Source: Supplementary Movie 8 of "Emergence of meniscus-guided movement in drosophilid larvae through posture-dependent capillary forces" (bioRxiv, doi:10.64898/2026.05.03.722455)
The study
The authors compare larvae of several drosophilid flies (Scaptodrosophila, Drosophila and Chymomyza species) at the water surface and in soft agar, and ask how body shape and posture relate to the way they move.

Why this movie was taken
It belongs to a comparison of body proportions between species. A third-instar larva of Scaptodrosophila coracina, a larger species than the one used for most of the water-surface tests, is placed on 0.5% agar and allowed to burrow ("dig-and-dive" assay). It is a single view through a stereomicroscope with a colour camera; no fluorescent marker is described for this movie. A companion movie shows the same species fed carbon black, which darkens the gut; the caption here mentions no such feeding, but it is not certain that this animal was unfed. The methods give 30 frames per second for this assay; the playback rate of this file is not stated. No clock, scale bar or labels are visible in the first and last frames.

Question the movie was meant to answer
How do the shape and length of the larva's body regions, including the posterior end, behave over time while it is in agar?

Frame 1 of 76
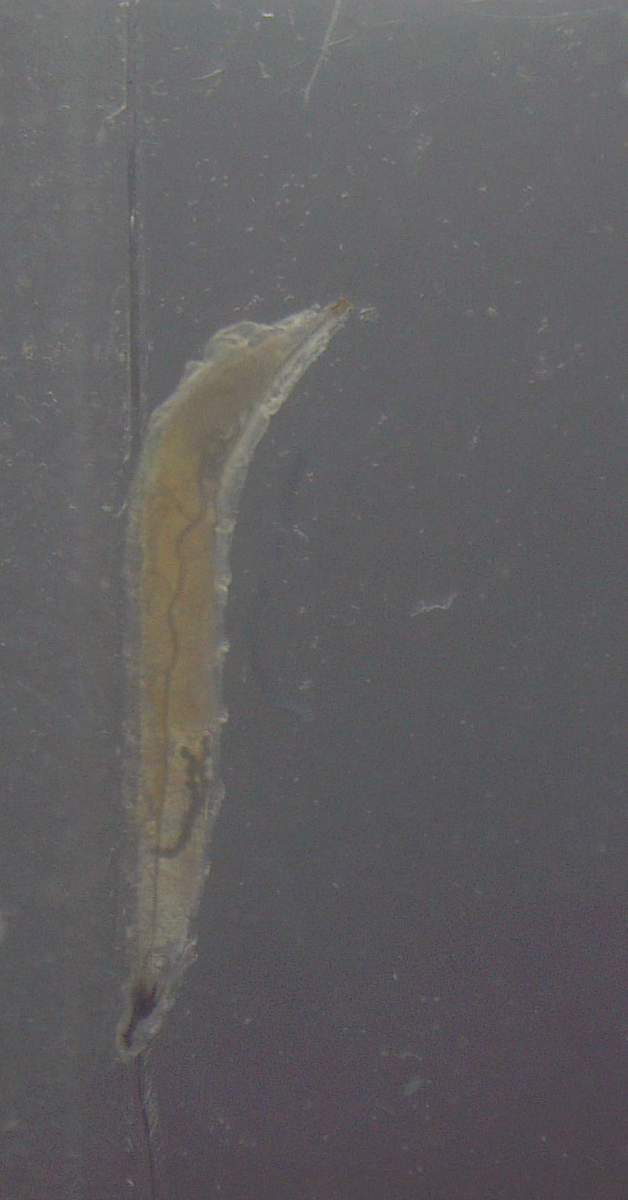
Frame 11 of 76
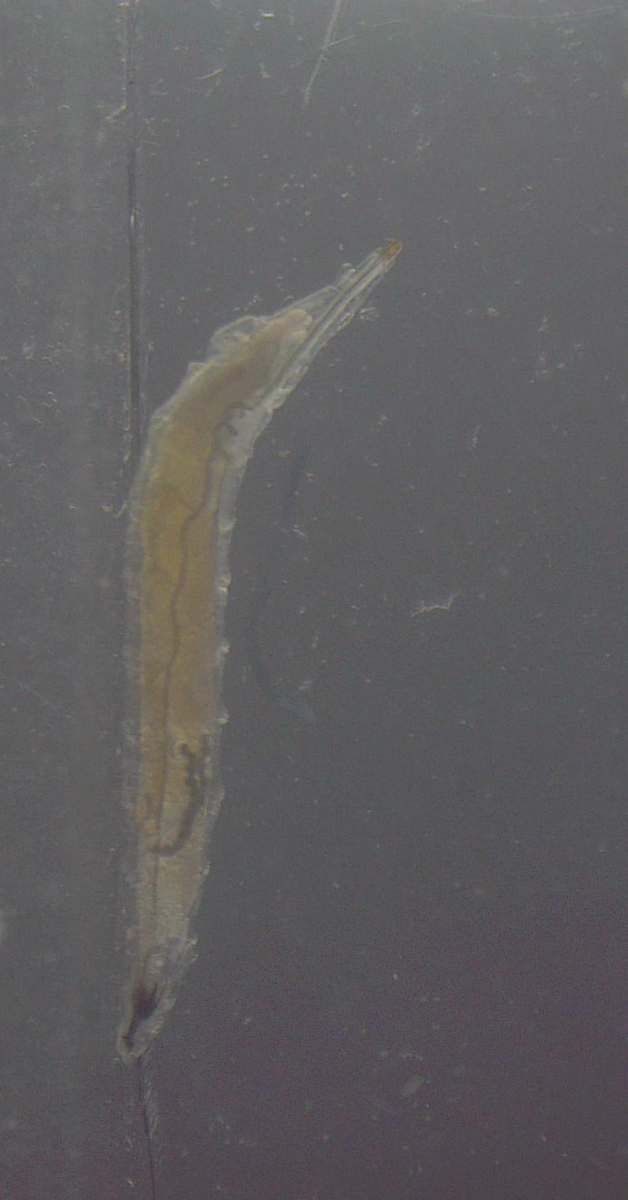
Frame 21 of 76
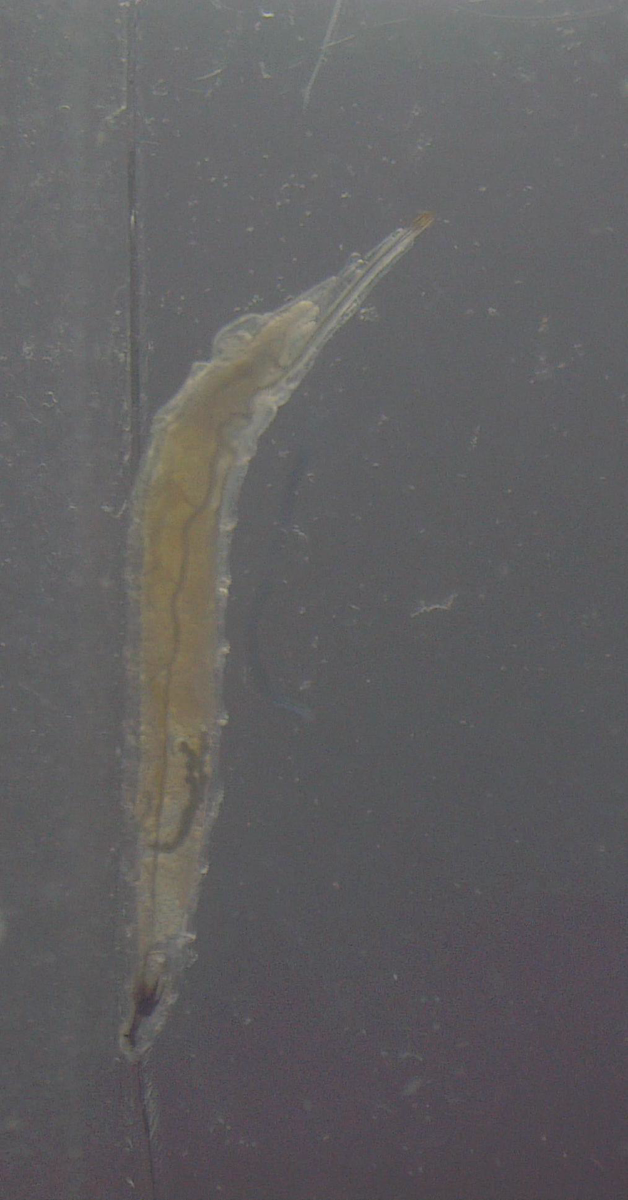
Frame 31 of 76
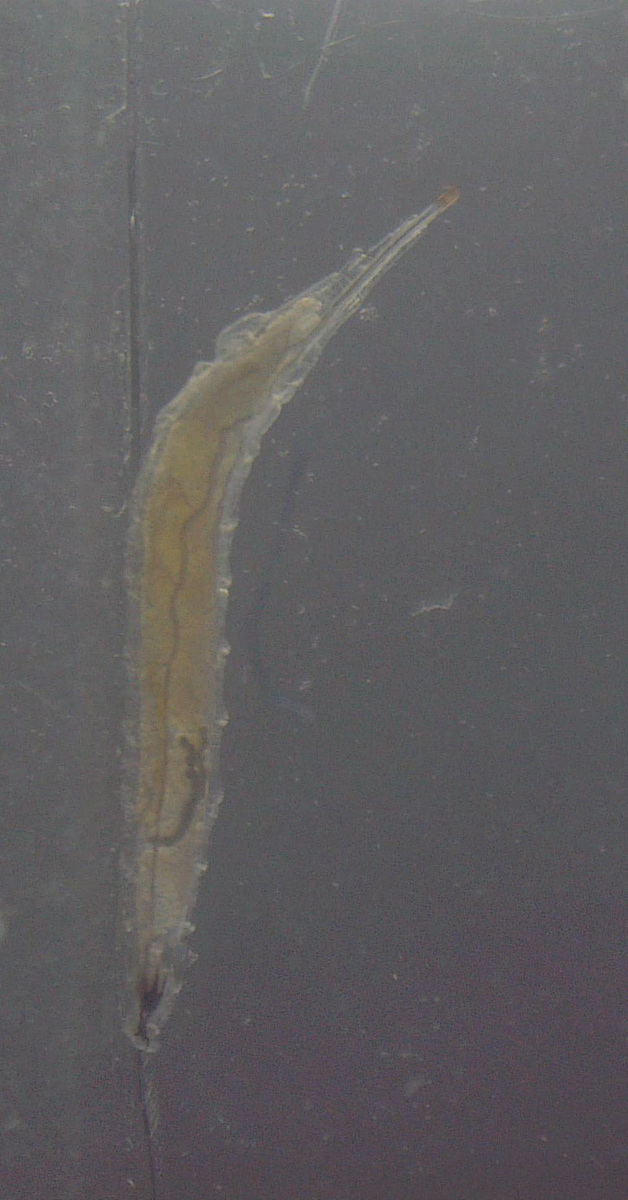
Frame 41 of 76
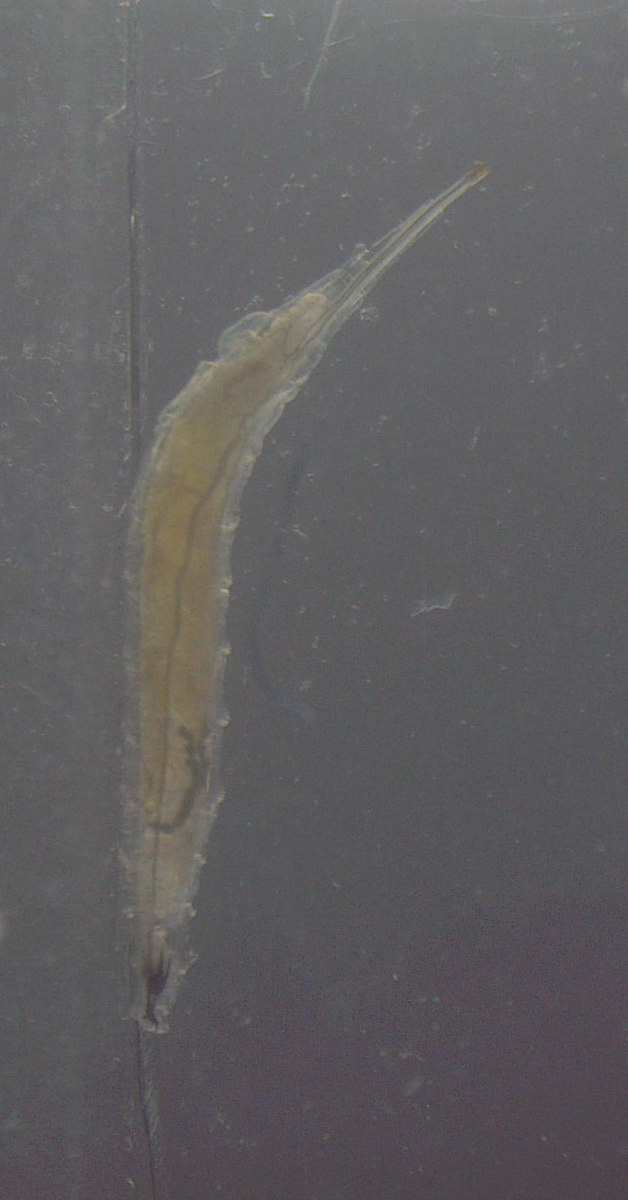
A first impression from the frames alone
The tail grows along its own tip's path, so its shaft later lies where the tip had been. The tip's path curves steadily to one side: its heading flattens from steep at frames 1-11 to shallow at frames 61-71. At frame 76 the tail's centreline passes, to within about a tail width, through the tip positions of roughly frames 11, 21, 31 and 41. The tail therefore does not swing as a stiff rod. Agar particles beside it are not dragged along. Inference: the tail could be guided by a channel its tip opens in the agar (or one left by an earlier retraction). It could instead unroll or evert from the tip, so that placed wall stays still, or be steered by tip muscles with the shaft held by the medium. The notes describe a curved tail but not that the curve is the tip's history. Rough reading from contact sheets.

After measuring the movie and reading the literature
Larval tail lies along its tip's curved path
In two fly larvae filmed in soft gel, the long tail came to lie along the curved path taken by its tip, and in the one extension that could be timed, a rim part-way along the tail advanced at about half the tip's speed, as a rolling fold of skin would.

Three tests this claim would need are missing: extension in free liquid, dye marks on the tail wall, and rim timing in a second animal. None of the movies opened allows them, so cause and mechanism below are inference.

What is seen is that, in 3 of 3 filmed extensions from two Scaptodrosophila coracina larvae in agar, the tail comes to lie along the path its tip took. In the main movie the tip turns 21 degrees over 280 pixels. The shaft afterwards shifts by 0.5-2 pixels over most of its length and up to 4.5 near the base; a straight swinging rod would sweep 7.5-13. The curve is shallow, so this alone is a modest test. Movie 9 is far stronger: the tip turns at the gel edge, giving a 66-pixel bow, and the shaft stays within about 4 pixels of it. Retraction starts back along the same line, within 2.6 pixels for eight tracked frames and 4-5.4 in the last two; the second extension takes a line up to 13.6 pixels away and keeps to it. Confinement by the gel within each extension is likely; one lasting channel is not needed.

The first reader asked whether the tail might evert at its tip. In the main movie it does not: the spiracle cap leads, and a narrow tube emerges from a rim that ends up about 95 pixels behind. Mean speeds are 3.22 for the tip, 1.76 for the rim and 0.46 for older wall. A rolling fold should move at the mean of tip and wall, 1.84; the rim agrees within about 10% at 12 of 15 times and misses by 21-28% at three. A separate ridge track gives 0.49 of tip displacement, about 14% less than the rule expects once wall motion is added. The rim's fractional position falls from 0.68 to 0.54, against uniform stretch alone.

Whether the rim is truly a rolling fold stays open. Freshly laid wall reads near still in 5 of 8 weak measurements and near tip speed in 3, perhaps from the tube inside. A rigid middle sleeve is not excluded, and this part rests on one extension.

The authors already propose folding-unfolding and show hidden cuticle appearing. In the text and figures I read they do not describe the tip's path or the rim's motion. Follow-the-leader growth with a two-to-one speed rule is standard in everting robots. What remains new is this case in a fly larva's tail, with the fold, if it is one, behind the tip.

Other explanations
1. Straight swinging rod: predicts 7.5-13 px sweep here and a bow of up to 66 px in Movie 9; later shifts are 0.5-4.5 px and about 4 px. Excluded in 3 of 3 extensions; Movie 9 carries most of the weight.
2. Eversion at the very tip (first reader's option): cap leads and the narrow tube emerges from a rim up to about 95 px behind it. Excluded for the main movie's extension; Movie 9 unresolved.
3. One lasting channel: Movie 9's second extension is up to 13.6 px off the first. Against it, but the base moved too, and an earlier extension before the main movie cannot be ruled out. Probability as sole cause 0.1.
4. Rigid middle telescope sleeve moving at half speed: fits the rim speed. It predicts wall behind the rim moving at rim speed; 5 of 8 weak readings are near still and 3 of 8 near tip speed, so not excluded. Probability 0.3.
5. Uniform elastic stretch alone: rim fraction falls 0.68 to 0.54. Disfavoured in 1 of 1 timed extension; a share of stretch remains possible, as the authors say.
6. Intrinsic curvature or tip muscles set the direction: compatible with the smooth main-movie curve. Can act together with gel confinement; 0.3 as a main contributor.
7. Tracking or drift artefact: drift <=0.15 px and 0.05 px in the tested frames of Movie 9; path seen by eye in the overlay. Unlikely.

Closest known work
Nearest: the source preprint 10.64898/2026.05.03.722455 (opened, parts read). Same animals and movies, same folding mechanism. Left as new: shaft follows tip path (3 of 3 extensions) and a mid-shaft rim at about half tip speed (1 extension).
PMC12811027 (opened, keyword passages): tip-growing robots. Same follow-the-leader growth, and inner material moving at twice the speed of internal components near the fold. Differs: there the fold is the tip; here a narrow tube and cap run ahead of it.
PMC9923007 (opened, keyword passages): burrowing in gels and muds by fracture and eversion; concerns worms, clams and robots, not a breathing tail extended backwards.
PMC5584988 (opened, keyword passages): dig-and-dive assay in Drosophila; posterior spiracles as snorkels; no tail extension kinematics in those passages.
PMC7805729 and PMC12310495: search openings only, not opened.
Searches on siphon or telescoping tail kinematics in fly larvae returned no match; that covers open-access titles and abstracts only.

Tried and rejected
Sideways template matching locked on to neighbouring stripes about 12-14 px away at 9 of 23 stations, though it recovered synthetic shifts; replaced by edge midlines. Edge midline on the cap failed (mask too narrow). Automatic ridges 'wall75' and 'diag' hopped to another feature, so two predictions in that call built on 'wall75' (such as 62.6 px) are void. Isolated fast readings in older wall (s=55, frame 57, 1.25; s=70, frame 63, 1.75) probably come from inner tissue, unproven. Redness centroid biased 1-2 px late. The wall speed of 2.07 at frame 26 is an outlier but was kept in the means. Width-based rim mis-detected at about frame 47 (185 px). Movies 4 and 5 not usable as free-liquid controls. Movie 9 rim not resolved. Checks stopped on an index error; rerun in a check.

